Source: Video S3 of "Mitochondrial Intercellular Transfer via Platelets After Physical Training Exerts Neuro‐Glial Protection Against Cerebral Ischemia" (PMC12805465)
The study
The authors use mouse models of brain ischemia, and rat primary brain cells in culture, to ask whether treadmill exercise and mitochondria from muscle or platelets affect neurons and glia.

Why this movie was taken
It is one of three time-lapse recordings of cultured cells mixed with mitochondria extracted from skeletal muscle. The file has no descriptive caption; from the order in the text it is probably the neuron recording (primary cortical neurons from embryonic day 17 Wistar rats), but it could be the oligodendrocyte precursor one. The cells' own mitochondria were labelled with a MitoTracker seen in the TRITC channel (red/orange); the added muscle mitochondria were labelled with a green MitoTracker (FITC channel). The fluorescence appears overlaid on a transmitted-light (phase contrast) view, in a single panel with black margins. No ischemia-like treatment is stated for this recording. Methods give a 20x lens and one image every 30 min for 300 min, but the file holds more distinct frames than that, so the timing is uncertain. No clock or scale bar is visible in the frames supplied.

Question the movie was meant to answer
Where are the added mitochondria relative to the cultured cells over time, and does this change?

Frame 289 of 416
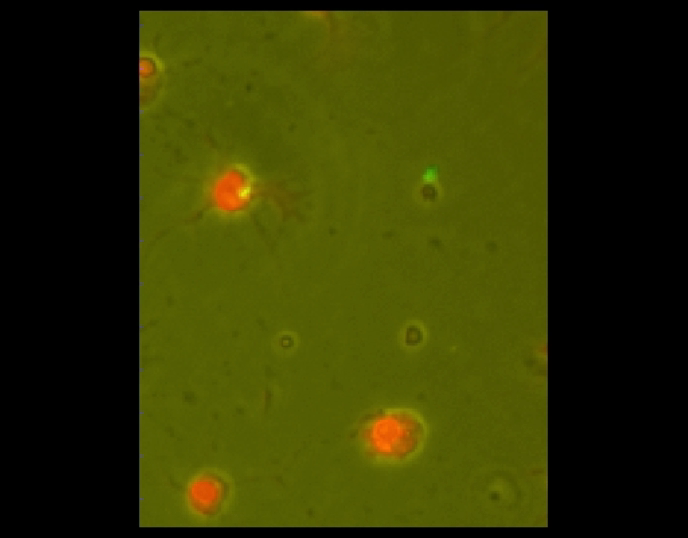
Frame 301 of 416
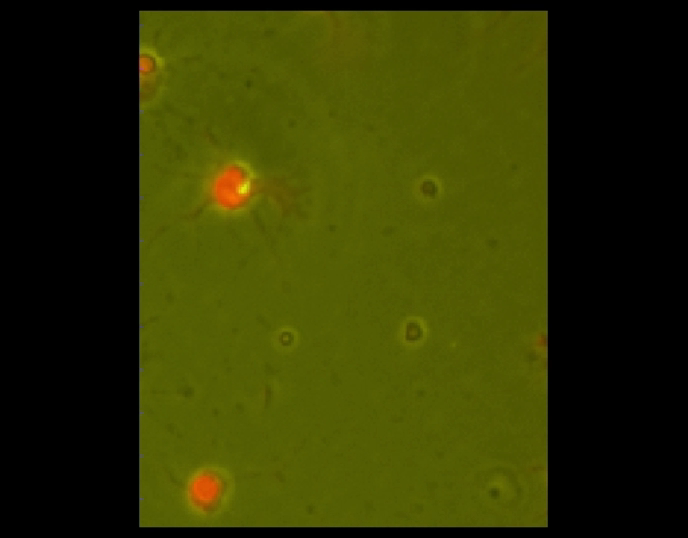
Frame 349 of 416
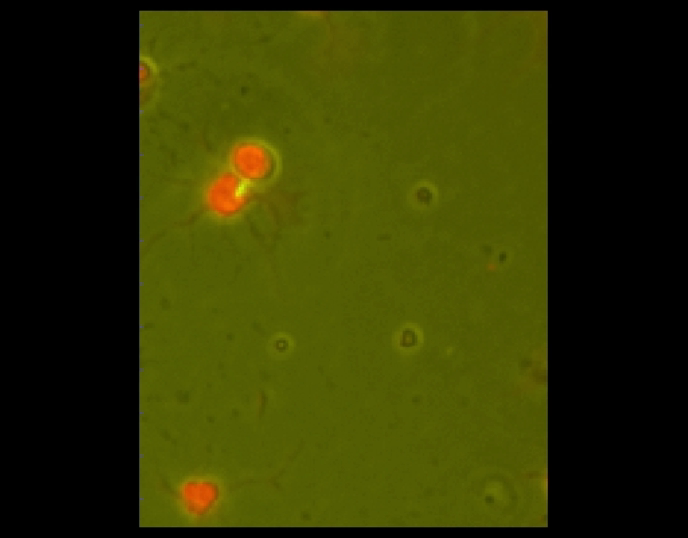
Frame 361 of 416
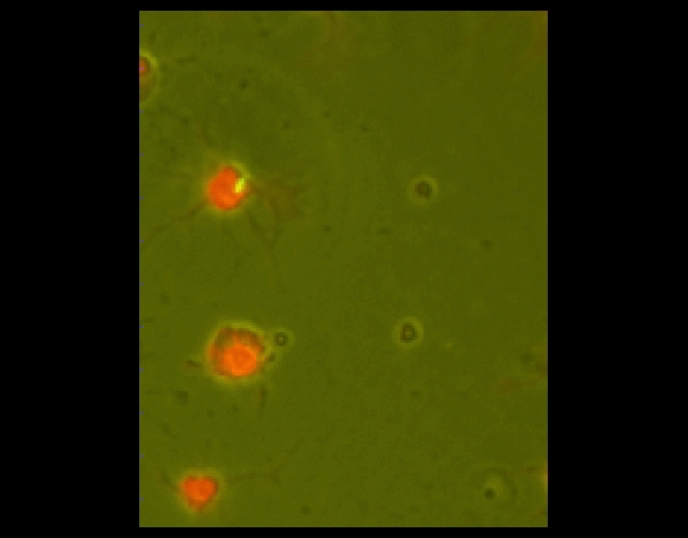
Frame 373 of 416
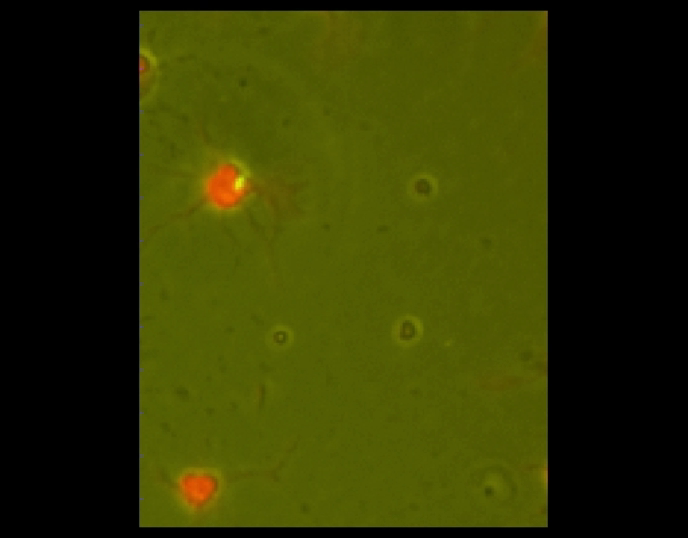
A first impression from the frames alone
The late intracellular-looking signal could be partly phase-bright material, so continuity with the donor cluster needs proof. In this overlay phase-bright rims look much like weak FITC, and over TRITC they give the same mixed tone as true overlap. The lopsided cell shows such an arc inside its soma from the first frame without any donor cluster. The signal on the anchored cell changes from clearly FITC-dominant (257) to mixed (269-289) just as a bright phase rim lies beside it. Continuous position favours the same donor clump, but its later changes between spot, rod and oblique tail (339-409) could include refractile cell edge. This matters because the mixed tone is the most tempting evidence for uptake or fusion.

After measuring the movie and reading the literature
Yellow spot is mostly real donor label
On the one cell that can be followed, the green clump that turns yellow is mostly genuine green label rather than a bright cell edge, but its position inside the cell is untested, and in the paper's astrocyte movie the same colour change is largely a rise in transmitted-light brightness.

What cannot be tested comes first: the separate colour channels and any depth information are not supplied, and the finding concerns one clump on one cell. Figure 5C shows the cell is an oligodendrocyte precursor and that this clump is the paper's own example of uptake.

The worry was that the yellow spot might be bright transmitted light at the cell edge. The clump is one object in 30 of 30 recorded images from 66, and absent in the five before. It approaches from 33 to 11 px from the soma centre, with one weak link, a 17.5 px jump between 210 and 222.

The spot is mostly green label. The lopsided cell's arc is real and donor-free, as reported, but dimmer and more orange. Green-to-red reaches at least 0.95 in 13 of 13 late spot images and exceeds it in 0 of 60 donor-free stained cell-images. Phase light raises red nearly as much as green (0.65-0.93 in the arc); at the spot, red rises little beyond spot-free stretches of the same soma edge. I infer a 5-22% phase share at 282-414. Against this, red exceeds every control stretch in 7 of 12 images, up to half the signal at 270 may be phase light, the tail at 354 adjoins a passing cell, and a fourfold rise then halving of local green is unexplained.

The worry is better founded for the one clump in the astrocyte movie. On contact its brightest pixels go from (143,217,74) at 393 to (249,254,172) at 429. Before contact, red followed blue closely in 49 images. That relation predicts nearly all of the 106-count red rise over this interval, and about 80% of the step at 399. Yet 7 of 7 images from 399 also keep a red excess of 9-35 (off-cell maximum 5), so red label contributes too. Off-cell the clump was already yellowish at times (red-to-green up to 0.86, against 0.81-0.98 after contact). In the neuron movie 6 of 298 clump-images hold at least five yellow pixels; the arrowed clump in Figure 6C stays green.

The supplement offers green turning yellow as the sign of uptake. Overlap in a flat image cannot tell inside from on top. Uptake of isolated mitochondria is known from work with 3-D reconstruction and immuno-EM, and dye evidence alone is already questioned. What is new is technical: phase light is a minor part of this colour change in one movie and a major part in another. Internalisation, fusion and mechanism remain untested.

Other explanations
1. The spot is mainly a phase-bright cell edge. For: rims look orange-yellow over TRITC and one adjoins the spot; in S1 phase brightness does drive much of the yellow. Against: 0 of 60 donor-free stained cell-images match it; colour balance. About 6% for 282-414; about 50% that it matters at 270 and in the tail at 354.

2. One donor clump replaced by another at 210-222. For: the 17.5 px jump. Against: one object before and after, 50 and 60 px. About 8%.

3. TRITC bleed or overlay gain. Against: soma G is at or below background where there is no spot. Under 3%.

4. The yellow means internalised. For: all spot pixels lie in the soma outline in 2 of 13 images (402, 414), 49-86% in 282-390. Against: projection gives the same result; no z-stack, quenching or membrane marker in the movie. About 45%; fusion untestable.

5. Dye leaking into host mitochondria. Against for this spot: it stays compact. Under 5%.

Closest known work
Nearest opened for the event: PMC12805465 (source): the same clump, read as uptake; differs in having no check on phase light or depth.

PMC4190914 Kitani 2014 (opened): isolated DsRed mitochondria imaged with phase and RFP every 5 min, engulfed within 1-2 h, with 3-D reconstruction and immuno-EM. Same kind of event; differs in cell type, genetic label and depth proof.

PMC13030966 Hole 2026 (opened): MitoTracker, including Green, reaches neurons without mitochondria. Nearest for the caution; a different artefact (dye transfer, not phase light).

Search hits only, not opened: PMC10917768, PMC5634993, PMC11368818.

Left as new: only a technical point about these merged movies, the measured phase-light share in S1 and S3.

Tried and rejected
Raw red rise at the spot (ratio 0.19-0.39) first suggested up to about 40% phase light; rotating the mask round the soma removed most of it, though not all.

An S1-is-only-phase-light reading was rejected: off-cell red follows blue closely (R = 1.02B + 51, residual SD 1.9, maximum 5, 49 images), but 7 of 7 images from 399 have a red excess of 9-35, beginning at 9-15 on contact (381-393). TRITC overlap therefore contributes too. High-blue pixels are also few at 411 and 417 (1 and 7).

'No yellow in S2' was corrected after counting every recorded image (6 of 298).

Landmark registration is unreliable at 366, so soma-relative distance was used. Merging with the second clump was rejected as the start of the brightening. True unmixing could not be done.

